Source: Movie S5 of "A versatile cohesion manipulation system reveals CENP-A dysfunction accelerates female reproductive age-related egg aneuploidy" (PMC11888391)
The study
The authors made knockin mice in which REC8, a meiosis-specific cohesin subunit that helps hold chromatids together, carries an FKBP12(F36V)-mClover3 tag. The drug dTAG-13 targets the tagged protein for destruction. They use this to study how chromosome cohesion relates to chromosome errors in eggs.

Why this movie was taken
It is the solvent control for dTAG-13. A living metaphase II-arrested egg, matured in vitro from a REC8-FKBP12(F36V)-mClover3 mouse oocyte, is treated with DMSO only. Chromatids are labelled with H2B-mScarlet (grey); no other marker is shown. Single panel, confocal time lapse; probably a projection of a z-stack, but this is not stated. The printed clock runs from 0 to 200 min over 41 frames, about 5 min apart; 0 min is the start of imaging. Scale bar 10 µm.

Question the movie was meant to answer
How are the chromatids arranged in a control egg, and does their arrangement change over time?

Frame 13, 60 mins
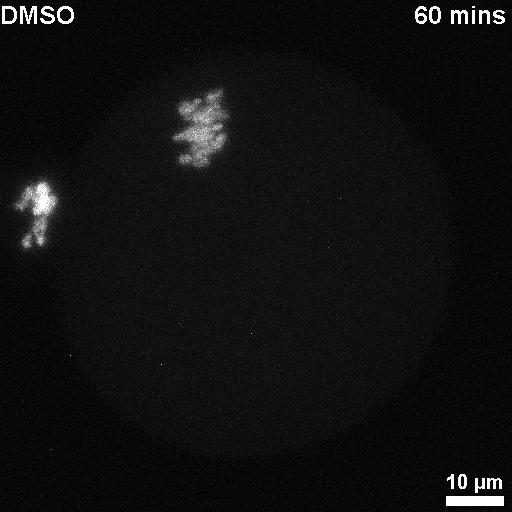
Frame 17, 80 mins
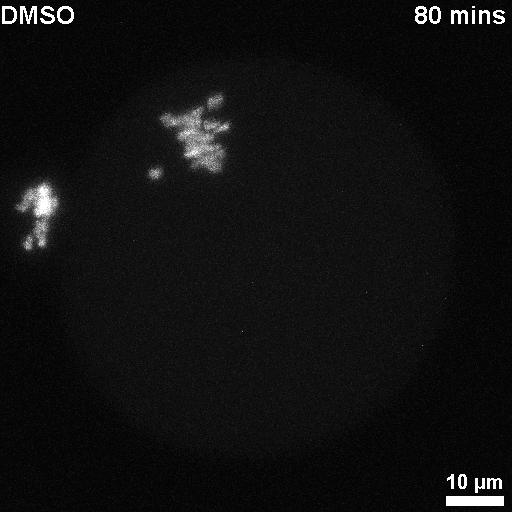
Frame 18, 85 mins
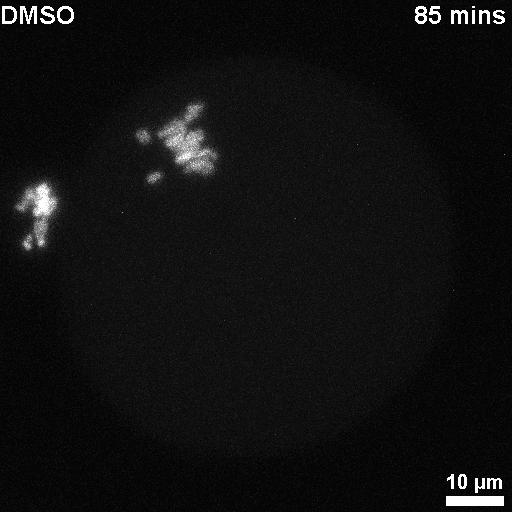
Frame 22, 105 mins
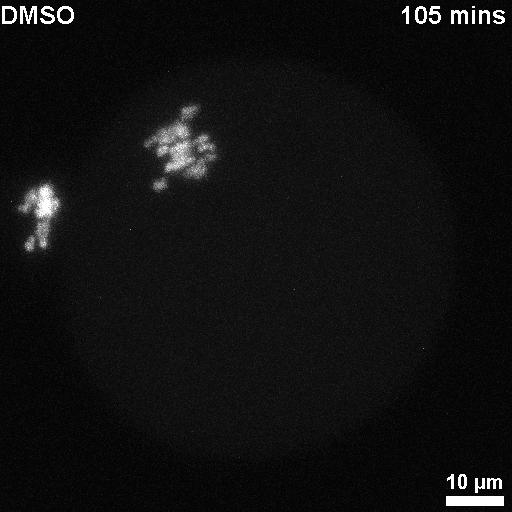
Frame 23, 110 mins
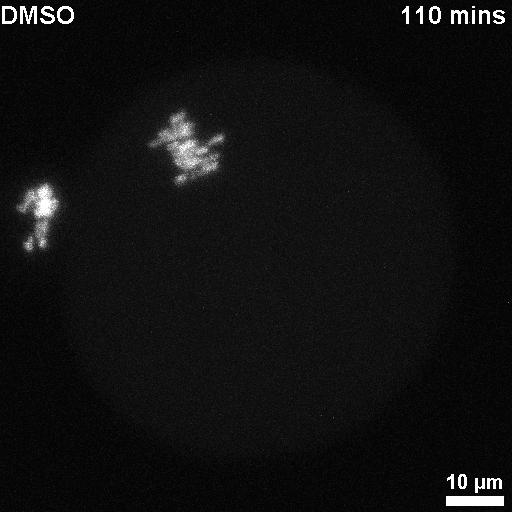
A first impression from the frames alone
A small chromatin body leaves the control plate, parks for about 25 minutes, then rejoins. Seen: between 60 and 65 min a lobe at the inner plate end becomes a separate compact body. It moves toward the polar body until 80 min, then stays within about 2 µm through 105 min while the plate shifts and turns beside it. It touches the plate again at 110 min. Known: opposing pulls on cohered sisters should hold a chromosome near the spindle equator, and single chromatids can stray and return. Inference: this is a single chromatid or a wrongly attached whole chromosome in a solvent control. Parking while the plate moves suggests it was briefly uncoupled from plate motion, and not simply riding at a spindle pole.

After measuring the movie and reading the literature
Stray chromatin leaves and rejoins control egg plate
In one egg given only the solvent, a small piece of chromatin, probably one chromatid, leaves the chromosome plate for about 45 minutes while several other pieces also loosen, and all return; the same group had already reported chromatids leaving and returning in eggs with weakened cohesion.

What cannot be said comes first: without z-stacks, centromeres or tubulin, the identity, attachment and cause of the stray body are untested, and this is one egg.

A metaphase II egg should hold its paired chromatids near the spindle equator. In this solvent-treated egg a compact chromatin body does leave. It separates at 65 min, is farthest at 80 min (10.0 µm from the plate centroid, across a 3.9 µm gap that falls almost to background) and merges at 110 min. Its signal is steady, so it is one object.

Two parts of the first report do not hold. The body is not alone: a second left body, a top body and a two-lobed right body detach or nearly so in the same bout. And 'parking while the plate moves' is weak: most of the plate's shift is one 5-min step, after which the plate is almost still while the body steps about 1 µm per frame.

The body is probably a single chromatid. Its length (2.1-2.4 µm) is about half that of the plate rods and matches bodies released in the dTAG-13 movie. One nearly isolated rod there carries about 2.6 times the signal of free bodies, though plate signal leaks into it. Against this, the stray body holds 4.2-4.7% of egg chromatin, nearer a whole chromosome; overlap changes the total, so this does not decide. No sister was identified. I put a single chromatid at about 60% and a whole chromosome at about 30%.

Other controls are quieter. None of three shows a sustained gap at the strictest threshold; two of three show weaker detach-and-return (S7, S13) and S9 none. The dTAG movie shows it strongly.

The source paper partly covers this. Fig 2D-E counts single chromatids in about 15% of DMSO eggs at 90 min, when this body is out, and Figs 3, 4 and S5 show similar control outliers. I found no text on return in controls. The nearest work, PMC9858517, reports about 62% of misaligned chromatids realigning within 3 h after partial Rec8 degradation. Normally centromeres stay about 1.9 µm from the equator (PMC6680117).

What remains new is small: the same excursion and return in one tagged-REC8 egg without a degrader. Its use is as a caution: a 90-min snapshot can catch a reversible excursion, and this control is not a quiet plate. Wild-type eggs imaged alike, with centromere and tubulin labels, would show whether the tag, solvent or light contributes.

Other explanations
1. Whole chromosome, wrongly attached or congressing late (about 30%). For: signal fraction near 1/20; near-pole chromosomes congress in prometaphase II (PMC6680117); the top and right bodies are about 1.5 times brighter and could be whole chromosomes. Against: compact half-rod length in the six frames measured, f14-20.
2. Tilt or a link hidden by the display (about 5%). Against: 3.9 µm gap near background, steady intensity. Raw stacks unavailable.
3. Light stress or deterioration loosening the plate (about 5% alone, may contribute). For: several bodies loosen together. Against: plate re-tightens by f25-30. Light dose unknown.
4. Uncoupling from plate motion (low). Against: the body moves while the plate is nearly still, f18-21.

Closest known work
PMC9858517 (opened by passages; Sci Adv 2023, same group) is nearest. Live mouse metaphase II eggs with partly degraded Rec8 in DMSO: separated chromatids leave and 'often' re-establish alignment; about 62% realign within 3 h against about 31% after cytochalasin D. 2 of 20 young DMSO eggs had at least two separated chromatids. Same: cell, stage, H2B label, 5-min interval, excursion and return. Differs: Rec8 was degraded there. Left as new: only that an excursion and return occurs in one solvent-treated tagged-REC8 egg with no degrader.

PMC6680117 (opened by passages): maximum centromere distance from the equator at metaphase II 1.9 ± 0.6 µm; syntelic chromosomes near the poles in prometaphase II. The body here, up to 9.4 µm from the plate centroid along its short axis, is well beyond that (chromatin centre, not centromere).

PMC12618256 (opened by passages): published version of the source.

PMC5454377 (abstract listing only): premature sister separation in aged metaphase II mouse eggs.

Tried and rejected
Signal fraction as a chromatid/chromosome test: not decisive, total varies with spread. Rod-to-body signal in dTAG f41: about 2.6, one rod only, with leakage from the plate. Plate angle by principal axes: unstable. Uncoupling from plate motion: not supported. Pixel clipping: few near-saturated pixels during the event. Small-component hits in S13 in a check were scale-bar debris, discarded. Matching sister body: cannot be assigned.

